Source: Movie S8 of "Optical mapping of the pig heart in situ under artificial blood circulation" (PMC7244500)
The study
The authors adapt optical mapping with voltage-sensitive dyes to the hearts of anaesthetised, open-chest pigs, and test whether electrical activity can be recorded in normal and pathological conditions.

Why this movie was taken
It belongs to the arrhythmia tests, in which ventricular tachycardia or fibrillation was induced by burst pacing above 10 Hz. This heart kept its physiological blood circulation; a glued metal frame (40 × 40 mm window) immobilised part of its anterior surface. The dye is di-4-ANBDQBS, whose fluorescence reports membrane voltage. The single panel is a 3D surface plot made in ImageJ, not a picture of heart shape: X and Y are the mapping area (105 × 105 pixels; about 0.43 mm per pixel in the methods), and Z is ΔF/F in % (axis -1.9 to 7.8). Colours from blue to red run from resting to excited. Anatomical regions are not labelled. The camera recorded at 500 frames per second; the time step between movie frames is not stated and no clock is printed.

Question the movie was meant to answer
How does the electrical signal vary in height, position and time across the mapped area during the induced arrhythmia?

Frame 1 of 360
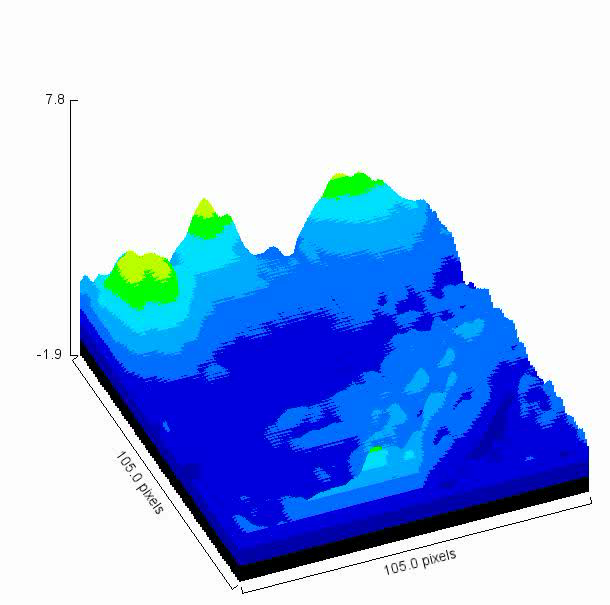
The system is the ventricular muscle of a living pig's anterior heart wall, still supplied by its own circulation. Its cardiomyocytes are coupled through gap junctions: sodium channels open and depolarise one cell, current passes to its neighbours, calcium current sustains the plateau, and potassium currents restore rest. Normally the conduction system organises this into one wave per beat, and refractory cells behind the front prevent re-entry. Burst pacing above 10 Hz can break that order, because waves meet tissue that has not yet recovered, block and circle back. The movie probes how the resulting arrhythmia is arranged, with di-4-ANBDQBS reporting membrane voltage as plot height.

At this moment the mapped muscle is electrically uneven. Three separate patches near one edge are partly depolarised, their signal reaching roughly the middle of the ΔF/F scale, while the muscle between that edge and the centre falls toward rest. A weaker, patchy band near the opposite edge may be another depolarised or recovering region. The muscle is therefore not in a single shared phase, but one frame cannot separate an advancing front from a repolarising tail, or tachycardia from fibrillation. Uneven dye loading, or residual motion despite the glued frame, could also contribute to differences in height.

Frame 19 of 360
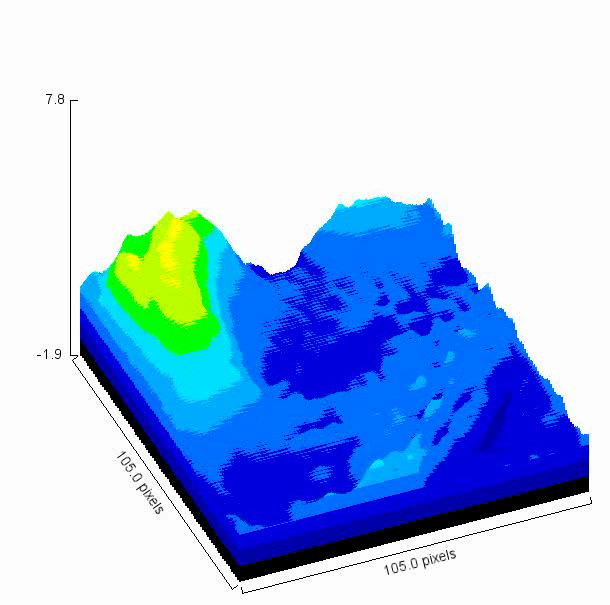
An excitation wave is advancing through one side of the mapped muscle while another region recovers, so the arrhythmia is moving activity rather than a fixed voltage pattern. The depolarised patch at one corner grows slightly taller and extends steadily along the adjoining side, taking in muscle that was near rest. Sodium current in newly excited cells, passed on through gap junctions, probably drives this front. It spreads much less toward the centre, perhaps because of fibre direction or cells there that are still refractory; these frames cannot tell which.

Over the same interval, the separate patch farther along the starting edge sinks toward rest, fitting repolarisation by potassium currents. The narrow peak between them also falls before the growing patch absorbs its flank. The weak band opposite mostly fades in place, so uneven signal quality may explain much of its patchiness. No closed re-entrant circuit is visible yet.

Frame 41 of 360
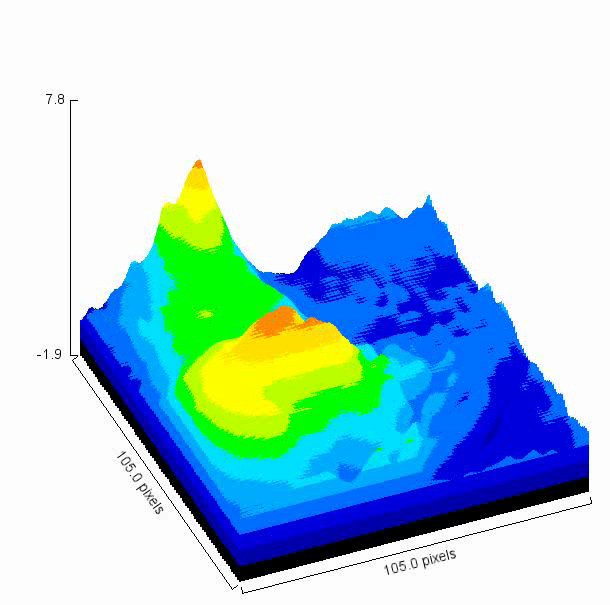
The excitation wave has moved on from its starting corner and is turning across the front part of the mapped muscle. Cells at that corner sink back toward rest while a broad new crest builds ahead of them, about a third of the way in from the near edge, overtaking the first patch's earlier height and widening along and toward that edge. This front-and-tail pattern fits sodium current recruiting rested cells as potassium currents repolarise those behind. A low depolarised skirt precedes the crest, perhaps because the dye signal blends cells at different depths.

The muscle beyond the crest's steep flank stays near rest, so the wave is bending around it. Cells there may still be refractory, or coupling across the fibres may be slow; if the block holds, it could become a pivot for re-entry, though no circuit has closed. A narrow peak on the starting edge also rises, joined by a ridge to the first patch, so those cells depolarise late, after the corner beside them has begun to recover.

The weak band opposite now strengthens as the front nears, so it is at least partly responsive muscle rather than mainly poor signal.

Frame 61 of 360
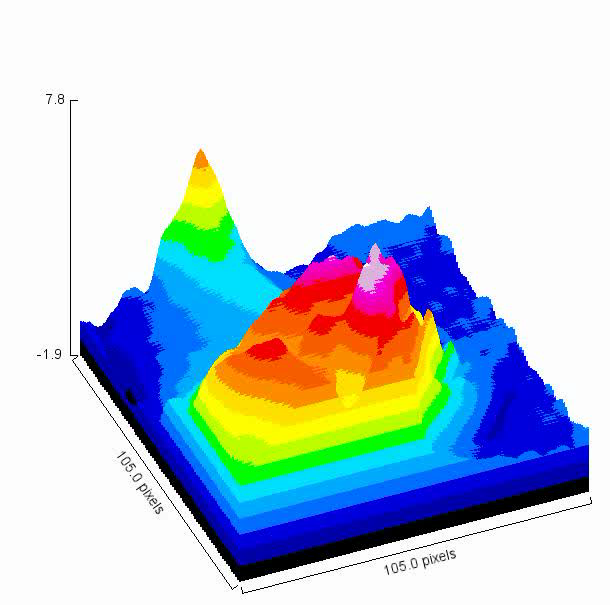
The wave has now recruited the front of the mapped muscle, from the side edge to about halfway along the near edge, while the muscle behind it repolarises. The crest rises steadily toward the top of the ΔF/F scale and fills toward the near edge; one small patch there lags, then joins, probably because coupling or excitability is lower. The straight terraces are the cut face of the plot at the window border, so the muscle there is itself depolarised, by about 4 to 6%, and the wave probably continues beyond the view.

The bridge toward the starting edge sinks almost to rest, fitting potassium-driven recovery. That could make the muscle excitable again, but no wave has re-entered it. The centre is now hidden behind the tall crest, so its state cannot be followed.

Muscle beyond the crest's far flank is still near rest, so the block or delay there persists. A very narrow summit near that flank is probably partly uneven dye signal, since gap junctions tend to smooth voltage between neighbours. The starting-edge peak stays tall as its flanks recover, suggesting late repolarisation or a local artefact.

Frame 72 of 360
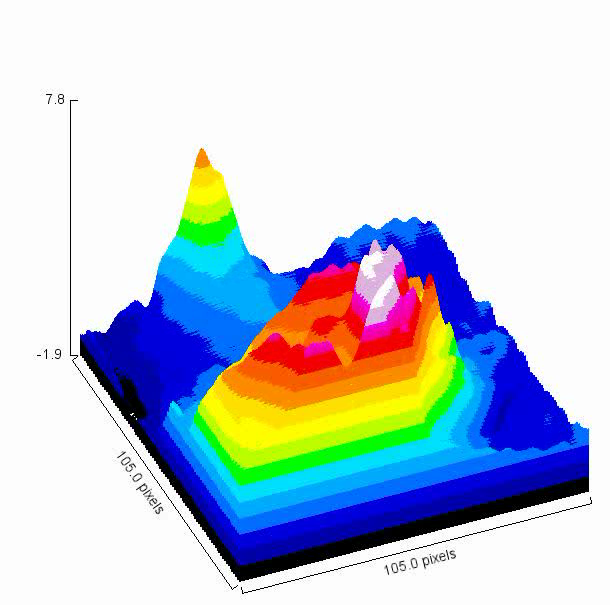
The excitation is still shifting across the muscle: cells along the crest's near side and far flank keep depolarising while those at its rear begin to recover. The rear shoulder drops slightly as the near part rises and the lagging patch nearly fills in, so the peak of activity is moving away from the starting edge. The far flank also creeps outward into resting muscle, which favours slow conduction there over fixed block, probably from poor coupling or incomplete recovery of sodium channels.

Behind the wave, the resting zone widens toward the crest, fitting continued potassium-driven repolarisation and possibly restoring excitability. One spot falls to the bottom of the scale, more likely baseline drift or motion than true hyperpolarisation. The starting-edge peak holds its height while its flanks shrink, so a local artefact remains plausible.

The narrow summit has broadened along with its neighbours, so it contains more real depolarisation than I suggested, though uneven dye signal may exaggerate it. No re-entry is visible yet.

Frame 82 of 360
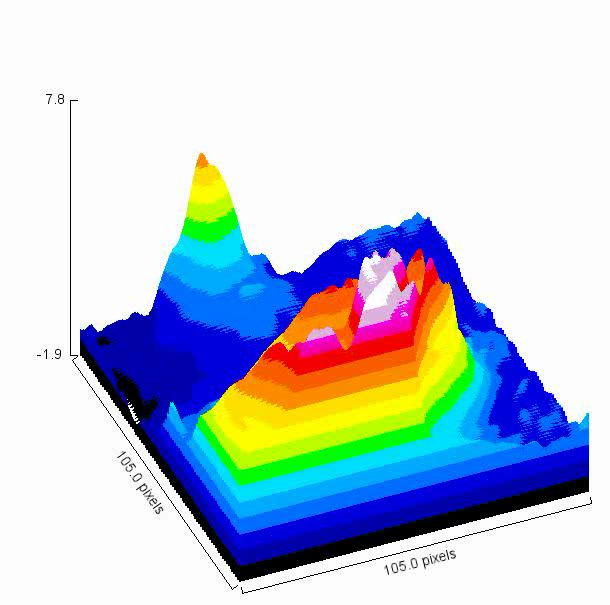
The wave is passing its peak at the rear while still recruiting muscle ahead, so the excited region is shifting across the heart wall toward the far flank. Cells on the crest's starting-edge side lose height steadily as the far flank climbs and pushes a little farther into resting muscle. Conduction there is slow but not blocked. The slightly raised patches in the band opposite, and at its near corner, may be the first depolarisation ahead of this front, though they barely exceed the background unevenness.

Behind the wave, the bridge to the starting-edge peak breaks down further as potassium currents presumably return these cells to rest. The lowest zone spreads along the side edge and starting corner with this recovery, but it now lies about 0.6% below the level the side-edge muscle held before the wave came. Contraction-related motion or drift therefore still explains part of that depth better than voltage does; a glued frame does not remove all motion from such recordings (PMC7698624). The starting-edge peak sinks only marginally, which leaves late repolarisation or artefact unresolved. No front has entered the recovered muscle.

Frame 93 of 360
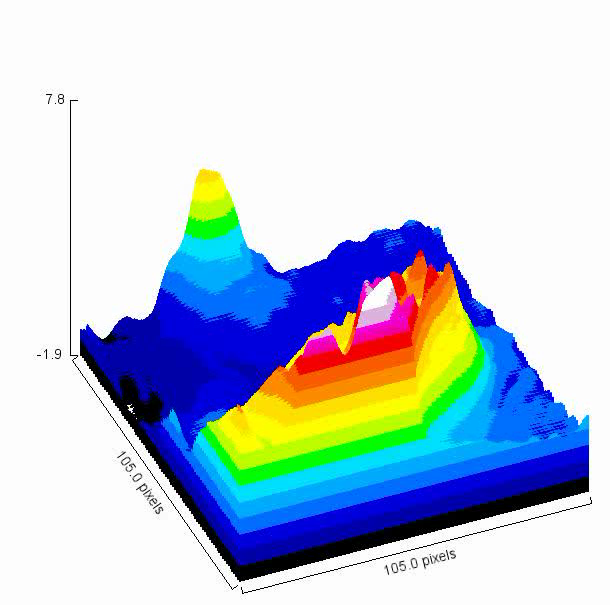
The wave is now repolarising from its rear faster than it gains ground ahead, so the excited strip is narrowing as it shifts toward the far flank. Cells on the crest's starting-edge side fall steadily, the summit shrinks with them, and a cleft deepens beside the crest's near end, fitting potassium currents overtaking a fading calcium-supported plateau.

Ahead, the far flank edges outward and the scattered raised patches beyond it merge into a continuous low rise toward the near corner. This strengthens the reading of early, slow depolarisation there, probably from current through gap junctions into incompletely recovered cells, though smoothing or signal from deeper layers could contribute. The far corner of that band fades slightly, so not all of it is being recruited.

The starting-edge peak finally loses its tip and flattens, favouring late repolarisation over a fixed artefact. The recovered muscle stays near rest, with no returning front.

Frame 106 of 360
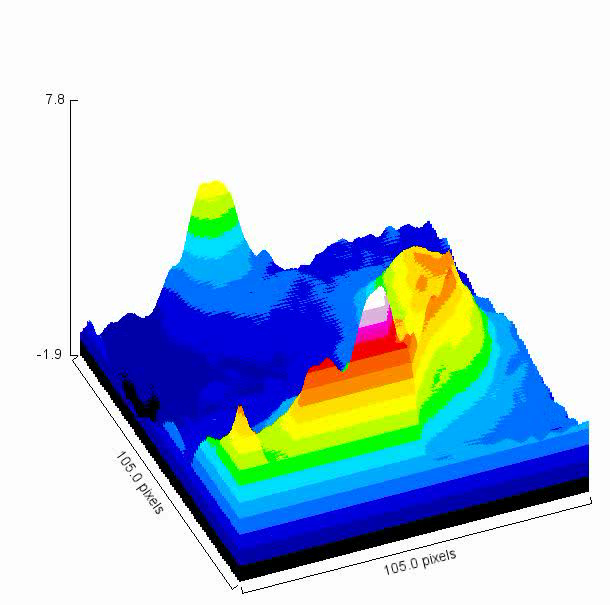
The wave is now turning along its far flank, back toward the side where the starting-edge peak stands, while the older crest repolarises behind it. The crest's shoulders sink and its summit thins to one narrow peak, fitting potassium currents closing the plateau. On the far flank, cells form a broad rounded dome that spreads away from the near edge, and a low rise appears late between it and the starting-edge peak. Some of that slope may simply be uncovered as the crest drops, but the rise extends into previously resting muscle, so early recruitment is likely.

This curved path fits a wave rotating around recovered tissue, the first hint of possible re-entry, though no circuit has closed. Toward the near corner, the low rise smooths but hardly climbs, so my earlier reading of advancing depolarisation there is weakened. A small spike at the crest's near end persists as its neighbours fall, suggesting late repolarisation or a local artefact. The starting-edge peak keeps declining slowly.

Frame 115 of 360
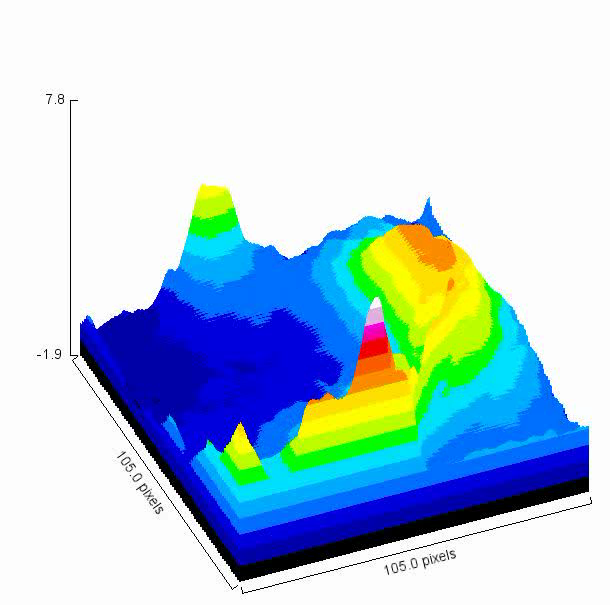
The front is now clearly advancing along the turn, recruiting recovered or nearly recovered muscle toward the starting-edge peak as the old crest repolarises. The dome broadens steadily on that side, its steep margin moving into muscle that was near rest. A low rise ahead of it links to the peak's widening flank and shrinks the central resting zone from the far side. This confirms that last interval's slope was real recruitment rather than just uncovered by the falling crest. Regenerative sodium current probably drives the dome, while the shallow rise may be electrotonic current through gap junctions or blurred signal.

Potassium currents presumably narrow the crest's summit and deepen the cleft at its near end, restoring excitability along a possible return path. The curved route strengthens the case for rotation, but no circuit has closed.

Depolarisation also creeps from the dome toward the near corner, so I discounted slow recruitment there too readily. The lowest spots at the starting corner lift slightly, too little to separate drift from returning excitation. A late spike at the far corner could be local activation or edge noise.

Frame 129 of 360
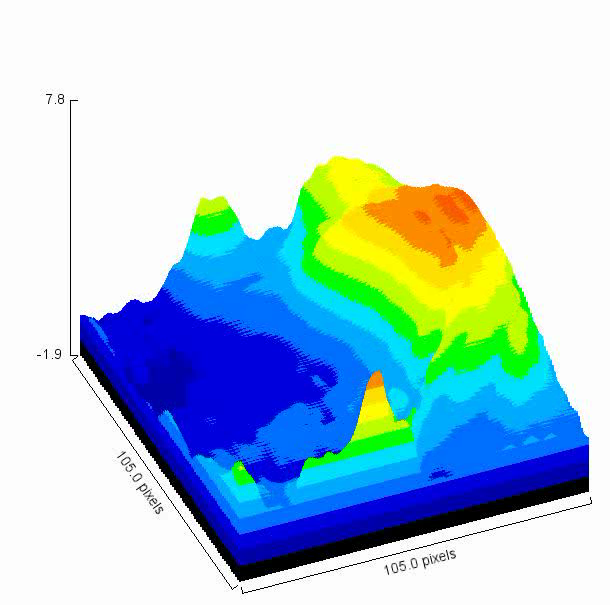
The rotating front has become the dominant excitation: it reaches the starting edge beside the older peak, while the crest that preceded it repolarises. Cells in the dome keep depolarising, and a new shoulder rises quickly between the far corner and the starting-edge peak, bringing muscle there from near rest to well up the scale. Regenerative sodium current in recovered cells probably drives this, with calcium current sustaining the dome. The far-corner spike shortens, then is lost from view behind the dome, so it may have been brief local activation or edge noise.

The old crest drops from the top of the scale to a small, narrow peak, and its near-end spike sinks too, favouring late repolarisation there over a fixed artefact.

The starting corner's lowest zone continues to shrink. This sustained lift could be early electrotonic depolarisation or baseline drift, since no steep front has arrived. The path now covers more of a loop, but re-entry remains unproven.

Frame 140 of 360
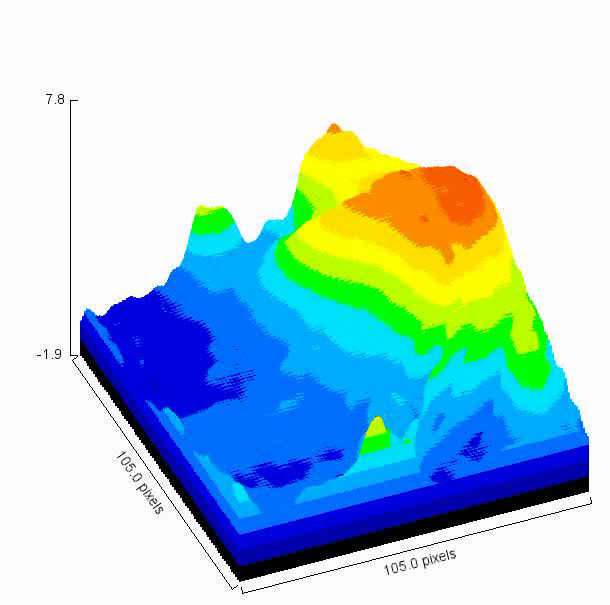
The returning wave is now depolarising the central muscle, which lay hidden behind the first crest and was at rest when that crest sank, so excitation is heading back toward territory it has already crossed. The dome's flank advances steadily into the centre, and the shoulder between the far corner and the starting-edge peak grows into a second summit, fitting regenerative sodium current in cells whose channels have recovered. Ahead of this steep flank, a much shallower rise spreads across the centre, and the resting zone retreats toward the starting corner. That lift follows the wave's direction, which favours early electrotonic depolarisation over the baseline drift I left open, though signal blurring could widen it.

The old crest's remnant sinks by about half and its near-end spike almost disappears, fitting late repolarisation and clearing the path ahead. The starting-edge peak barely changes, still separated from the new summit by a notch, perhaps because cells there are refractory or poorly coupled. Re-entry looks more likely, but no steep front has reached the starting corner.

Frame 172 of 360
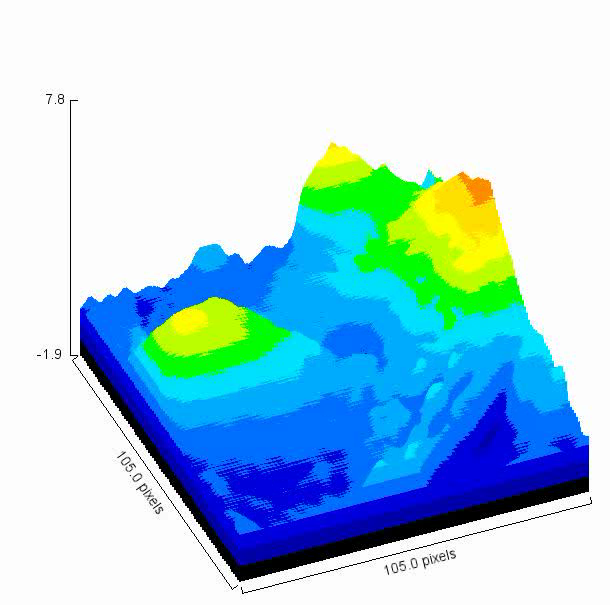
The wave has re-entered muscle it excited earlier: it now stands midway along the side edge, on the path the first front took from the starting corner, making rotation the simplest reading. A tongue of depolarisation grows out of the dome's central flank, crosses the centre toward the side edge, then separates and climbs into its own peak, about as high as the first patch. It begins continuous with the dome, which favours spread from there, but it then grows as a separate peak, as a wave surfacing from deeper muscle would. This dye cannot settle the matter, since in rabbit heart it gathers light from nearly 5 mm down (PMC4400155). Sodium current probably regenerates this front in recovered cells. The lowest zone along the edge nearly vanishes as it approaches, so the late part of that lift was probably early depolarisation.

Behind it, the dome shrinks toward the opposite side and a trough opens between them, fitting potassium-driven repolarisation and a fresh path for another turn. The starting-edge peak and old crest remnant fall almost to rest, so both were probably late repolarisation. The near corner also sinks, weakening the case for recruitment there. The starting corner itself is still near rest, and one return does not prove sustained re-entry.

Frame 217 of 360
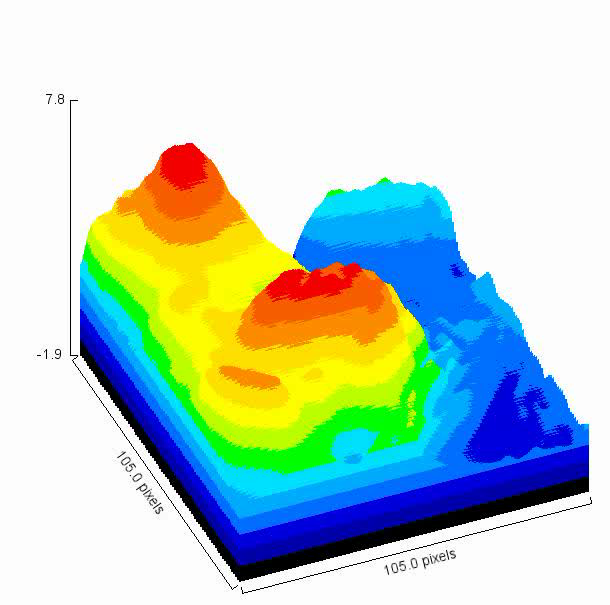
The wave makes a second pass, but it breaks out from a different place and in two directions. At first it barely spreads: midway along the side edge the peak grows taller but narrower, while the dome fades at the opposite side and the muscle between falls to rest. One front then repeats the first route, running quickly along the side edge and turning across the front muscle, where a tall new crest forms about 170 frames after the first. The other runs the opposite way, back into the starting corner, which fired first on the earlier pass. The pause probably reflects too little current to excite incompletely recovered muscle, but a wave rising from deeper layers would also appear as a peak growing in place.

The starting-edge muscle also rises steeply, to above 5%, so its earlier peak came at least partly from excitable tissue. The starting corner is still strongly depolarised as the front crest forms, whereas on the first pass it had nearly recovered, so the circuit is not an exact copy. Near the front edge a small patch lags again, favouring a persistent local weakness in coupling or excitability. The regular return leans toward organised tachycardia, but a source hidden deeper remains possible.

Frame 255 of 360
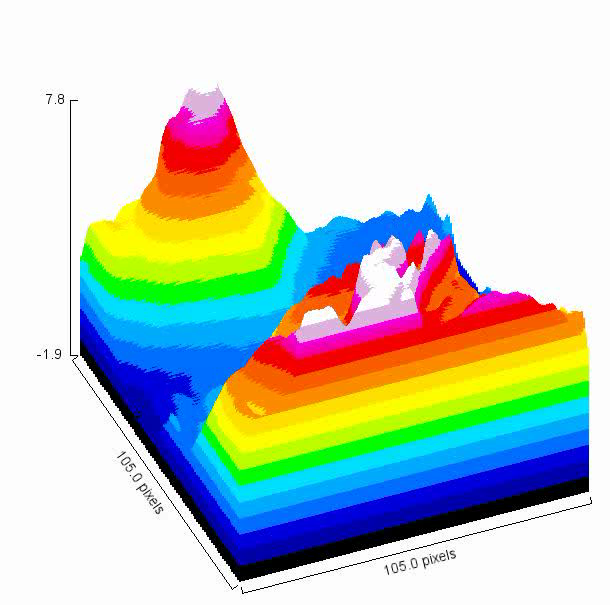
The second wave now recruits more muscle than the first, exciting the near corner that had responded only weakly before. The crest's flank creeps outward, but the corner does not wait for it: its outermost end rises slightly ahead of the strip between them, and the two then merge, so the whole front edge stands at about 5% or more. This fits a second front arriving from outside the window or from deeper muscle and meeting the slow advance across the flank, rather than spread through the flank alone. I made too much of that corner's earlier fading: its muscle is excitable, and sodium current has probably now fired there. The lagging front-edge patch is fully recruited, level with its neighbours.

Behind the wave, the bridge between crest and starting-edge peak collapses to rest, fitting potassium-driven recovery and isolating that peak, which rises, then holds as its base narrows. Delayed repolarisation there is plausible, but contraction-related motion or uneven dye signal may exaggerate it and the crest's jagged summits, which reach the top of the scale. The changed route still allows re-entry, but makes a strictly repeating surface circuit less likely.

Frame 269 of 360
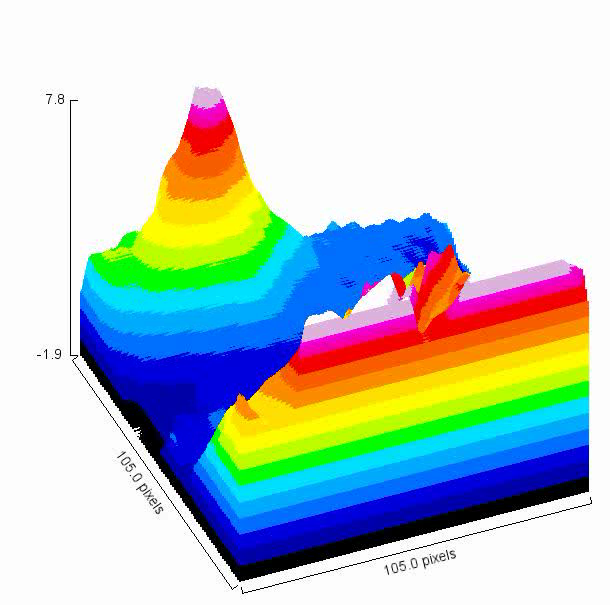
The second wave is finishing its sweep into the near-corner muscle while the muscle behind it repolarises. Cells from that corner along the front edge climb steadily to the top of the ΔF/F scale, as the rear of the crest falls away and leaves mainly the muscle along that edge depolarised. Sodium current has probably recruited these cells and calcium current now sustains them, while potassium currents restore the muscle behind. The visible part of the centre, toward the side edge, is at rest; the rest is hidden behind the tall front edge. No front is yet turning back along the far side as on the first pass.

A small patch where the side and front edges meet now stands slightly above its sinking neighbours. A spike lingered at this same place as the first crest recovered, which favours locally late repolarisation over weak signal. The starting-edge peak keeps its tip as its shoulders shrink, so its delayed repolarisation remains local. A strip of the side edge falls to the bottom of the scale, probably from baseline drift or motion added to recovery. The far-corner spike collapses quickly, leaving brief activation or edge noise unresolved.

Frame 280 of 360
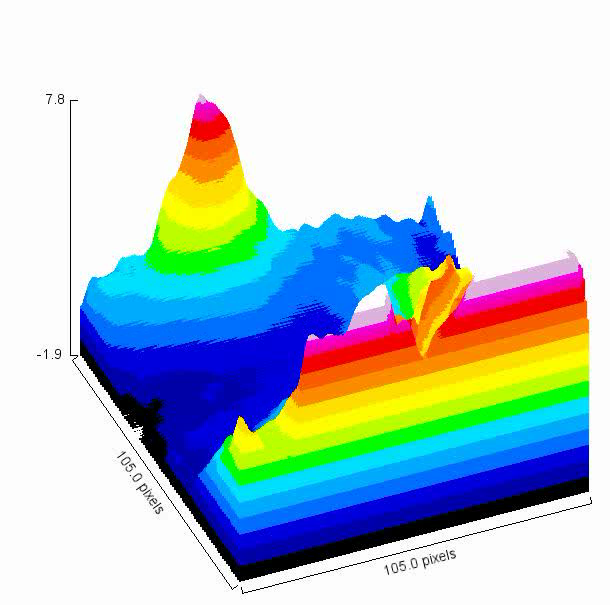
The second wave is now repolarising at its rear and along the front edge, while the far side shows the first weak sign of another turn. The front-edge muscle loses height away from the near corner, the jagged summits sink, and the visible part of the centre stays at rest, fitting potassium currents outlasting the fading calcium-supported plateau. At the near corner, cells hold near the top of the ΔF/F scale. The small patch where the side and front edges meet falls more slowly than its neighbours and now stands clear of them, supporting late recovery there.

Along the far side, a shallow rise gradually joins the starting-edge peak's flank to muscle behind the front edge. It resembles the foot that preceded the first turn and may be electrotonic depolarisation through gap junctions, but no steep front confirms that sodium channels have fired. The far-corner spike regrows steadily, at a similar stage to before, favouring local activation over random edge noise. The starting-edge peak loses its tip and shoulders, so its delayed repolarisation is finally under way.

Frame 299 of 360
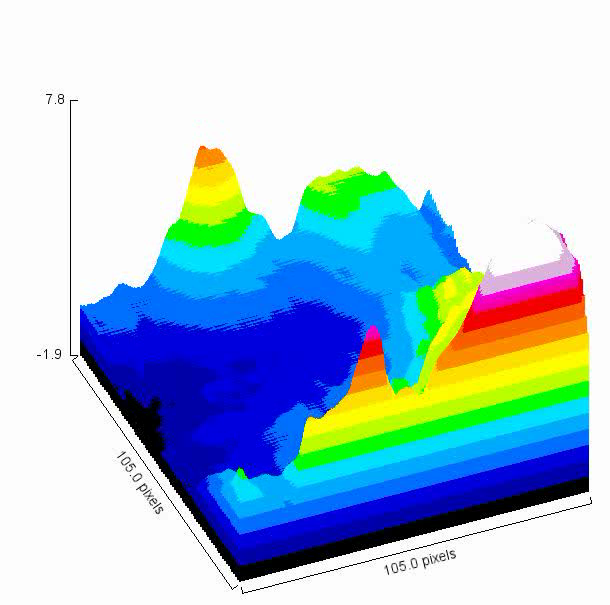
The wave is making a second turn along the far side: the weak foot has become a definite new depolarisation as the older crest repolarises. Between the starting-edge peak and the far corner, cells rise steadily into a broad dome about midway up the ΔF/F scale, with a low slope spreading toward the centre. Sodium current has probably now fired there, about 170 frames after the first turn. The dome rises largely in place, and the muscle just inside it, which carried the tall part of the first dome, stays near 1%. Breakthrough from deeper muscle or entry from outside the window is therefore at least as likely as simple surface rotation.

Potassium currents presumably lower the front edge, leaving a narrow peak and shoulder; the first crest also ended as one narrow peak, favouring locally late repolarisation. The small patch where the side and front edges meet nearly vanishes and the starting-edge peak keeps sinking, so both were delayed rather than fixed. The near corner stays at or beyond the top of the labelled scale, perhaps exaggerated by motion or dye signal. No front has reached the starting corner, which sinks to rest.

